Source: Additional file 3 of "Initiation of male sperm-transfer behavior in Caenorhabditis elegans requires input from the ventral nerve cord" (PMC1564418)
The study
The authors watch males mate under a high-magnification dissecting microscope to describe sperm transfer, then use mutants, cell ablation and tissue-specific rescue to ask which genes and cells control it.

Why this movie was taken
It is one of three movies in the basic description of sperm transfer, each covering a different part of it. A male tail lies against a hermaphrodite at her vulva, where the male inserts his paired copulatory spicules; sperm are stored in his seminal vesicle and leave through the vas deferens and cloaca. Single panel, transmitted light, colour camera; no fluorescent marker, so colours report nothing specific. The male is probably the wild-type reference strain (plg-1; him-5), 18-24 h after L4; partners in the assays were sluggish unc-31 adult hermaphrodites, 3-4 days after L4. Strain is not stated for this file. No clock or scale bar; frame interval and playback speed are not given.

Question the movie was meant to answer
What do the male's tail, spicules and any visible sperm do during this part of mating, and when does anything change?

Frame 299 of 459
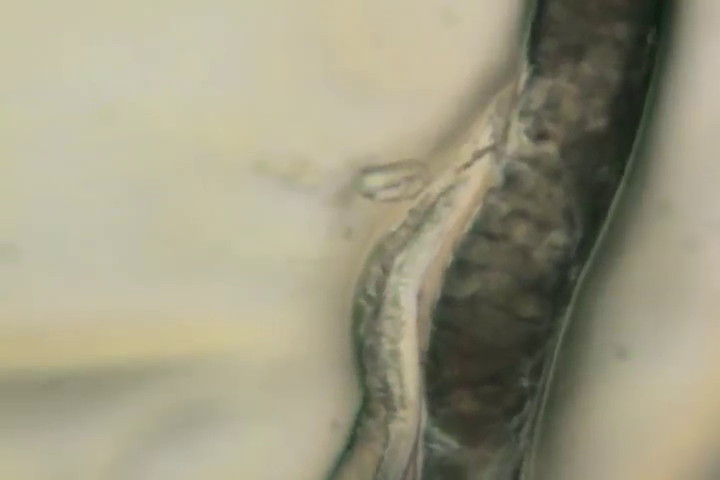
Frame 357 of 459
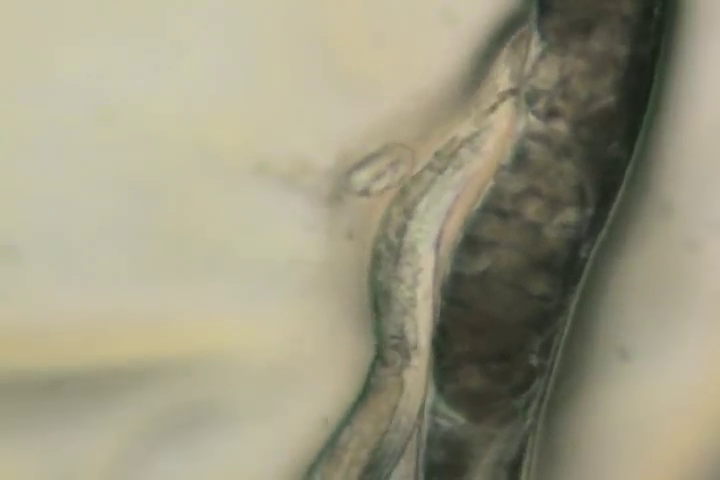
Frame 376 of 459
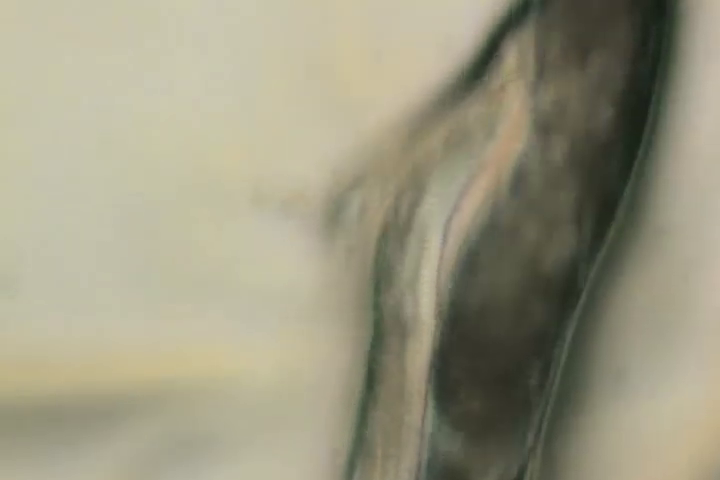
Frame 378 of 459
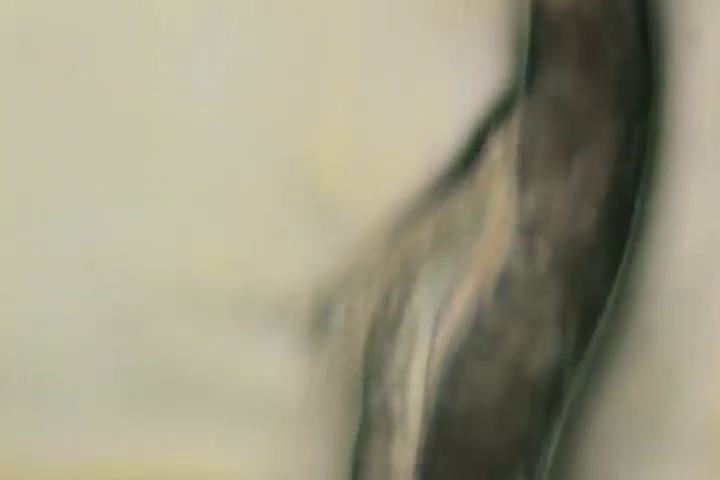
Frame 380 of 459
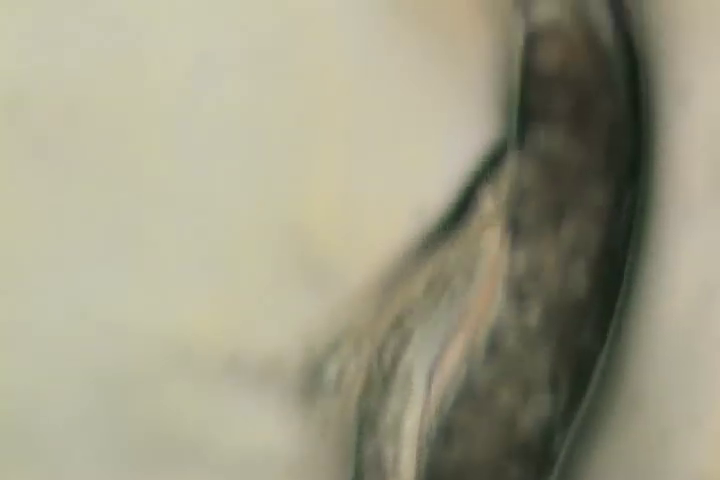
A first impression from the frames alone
The hermaphrodite stops moving as the male's tail starts to slip, as if his backward push had been moving her. Seen: until about frame 300 the pair slides together along her axis, in the direction the male's tail points. Her internal patches then slow and nearly stop while his tail continues the same way and starts to slip past them. Inference: if her own crawling drove the joint slide, losing his grip should not stop her. If his backward push drove it through a gripped contact, losing grip should leave her behind while he carries on, which is the order seen. The contact would then act like a clutch. A complication is that the arch first lagged the tail (frames 125-183), which suggests she pulled him early. The driver may therefore change from her to him between about frames 183 and 240, when the arch begins to advance as far as the tail. Her stopping by chance remains possible.

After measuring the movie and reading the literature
Mate stops as withdrawing worm male slides on
In one filmed pair of worms, the male's tail slipped along his mate in two steps after he withdrew: she sped up at the first, stopped dead at the second while he carried on, and later started again, but whether he was dragging her or she was crawling by herself is untested.

The movie shows the end of copulation. The paper uses it only to show that the spicules retract, which happens at about frames 125-144. The question here is who moves the pair afterwards. The test that would decide it, a paralysed partner, cannot be run on these files, and the one clear comparison, the initiation movie, goes against male drive.

Seen: until about frame 298 male and hermaphrodite slide together in the direction his tail points, with speeds correlated at 0.96 and no lag, against a stable background. This joint slide began before the spicules came out. The break then comes in two steps. At 298-299 the male surges: his body moves faster than his tail, the stretch behind the tail shortens by about 6 px, and the tail slips past her. She does not slow: she goes from 0.28 to 0.74 px/frame. From 305 to 317 there is almost no slip. At 318 she stops, in 6 of 6 patches, while he continues at about 1 px/frame. At 339 she starts again, and both slow at about 353.

The first reader was right that she stops while he carries on, but slip came 20 frames earlier and went with her speeding up. The coincidence at 318 proves little, because a steadily moving male must slip whenever she stops. The restart was missed.

Is he dragging her? For it, his speed changes with hers at 3 of her 4 speed changes in 299-353, and she never advances while he is still. Against it, the unmatched change is the stop itself; she advances in only 2 of 5 slip phases; speeds correlate at just 0.31 over 300-352 and -0.6 over 306-320; and later his tail slides about 35 px along her while she creeps slightly the other way.

The other movies do not help him. In S1, over frames 322-338, her body moves about 39 px, his spicules about 23 and his arch about 7: she pulls him. In S2 the driver is unclear. Joint sliding is thus 3 of 3 movies, male drive shown in none.

The passages read and Figure 1 do not report this. The nearest paper opened, PMC12843523, measures partners in contact and finds her speeding up. What remains new is one two-step slip in one pair. I put male drag within 299-353 at about 40%, her own crawling at 37%, and the cause as untested.

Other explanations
1. She crawls intermittently on her own and pauses by chance at 318-339. About 37%. For: slow spells recur at about 229, 253 and 294; in S1 she outruns the male tail; in 443-459 she creeps a few px against his direction. Her outline stays on a fixed track without a visible bending wave on rows 160-340, which fits crawling in a groove and dragging equally. Against: her other slow spells coincide with his, and her speed-ups at 300 and 339 match his.

2. Mixed: both contribute within 299-353, for example she crawls and his surge adds to it. About 20%. For: the surge at 299 with her speed-up, plus her independent motion in S1 and at 443-459. No measurement separates it from the first two.

3. Artefact (stage drift, focus, held frames, tracker loss). Under 3%. The background is stable, 6 of 6 patches agree, and the held frames are too short to give 20 still frames while the male moves. The stage move at about 376-386 comes later.

4. A simple clutch, in which loss of grip at about 302 stops her. Rejected as stated: slip precedes the stop by about 20 frames, and she speeds up at its onset.

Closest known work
NEAREST: PMC12843523 (opened): measured hermaphrodite and male speeds around contact; she speeds up at contact and at its end, and the author suggests she breaks away. Its S1 Video shows a pair moving rapidly in contact. Same: partners moving together in contact. Differs: she is taken as the driver, whole animals were tracked, and there is no slip at the vulva. It also reports that 3-day-old hermaphrodites lack the speed-up.

Left as new after that paper: only the frame-by-frame two-step slip after spicule withdrawal, with her speeding up, stopping and restarting, in one pair.

- PMC9802279 (opened): sliding of the male tail relative to the hermaphrodite is sensed by PCA through TRP-4. Same: relative sliding. Differs: no analysis of who moves whom in the passages read.
- PMC4103683 (opened): spicule retraction, refractory period and backing speed along paralysed mates. Differs: mate displacement is not reported in the passages read.
- PMC2715377 (opened) and PMC5295609 (opened): backing, tail posture and copulation on partly paralysed or paralysed mates; no dragging in the passages read.
- PMC3618225 (not opened, abstract only): male directional control by command interneurons.

Searches in checks found no report of a male dragging a hermaphrodite by stick-slip; they cover open-access titles and abstracts only.

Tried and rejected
- Lead-lag between partners in 166-299: peak at zero lag and nearly symmetric, so it names no driver.
- Axial strain of her body: below about 2 px in 349, so no sign of push or pull.
- Speed correlation after the first slip: 0.31 (300-352), -0.6 (306-320), 0.68 (320-340, where she hardly moves); it does not support steady drag.
- Outline for a bending wave: flat on rows 160-340; top and bottom rows were unreliable.
- First S1 tracking partly failed, with templates sliding along edges and background specks lost; redone in a check.
- S2 frames 445-469: both slide together against a stable speck, but the speed gradient is mixed, so no driver is assigned. S2 frames 69-129 show her shifting the other way against the speck, so joint motion is not always tail-first.
- A check switches background reference at frame 60, which makes a false 45 px jump; only differences within each part are used.
- Not run: paralysed partners, force measurement, repeat pairs. The files do not allow them.

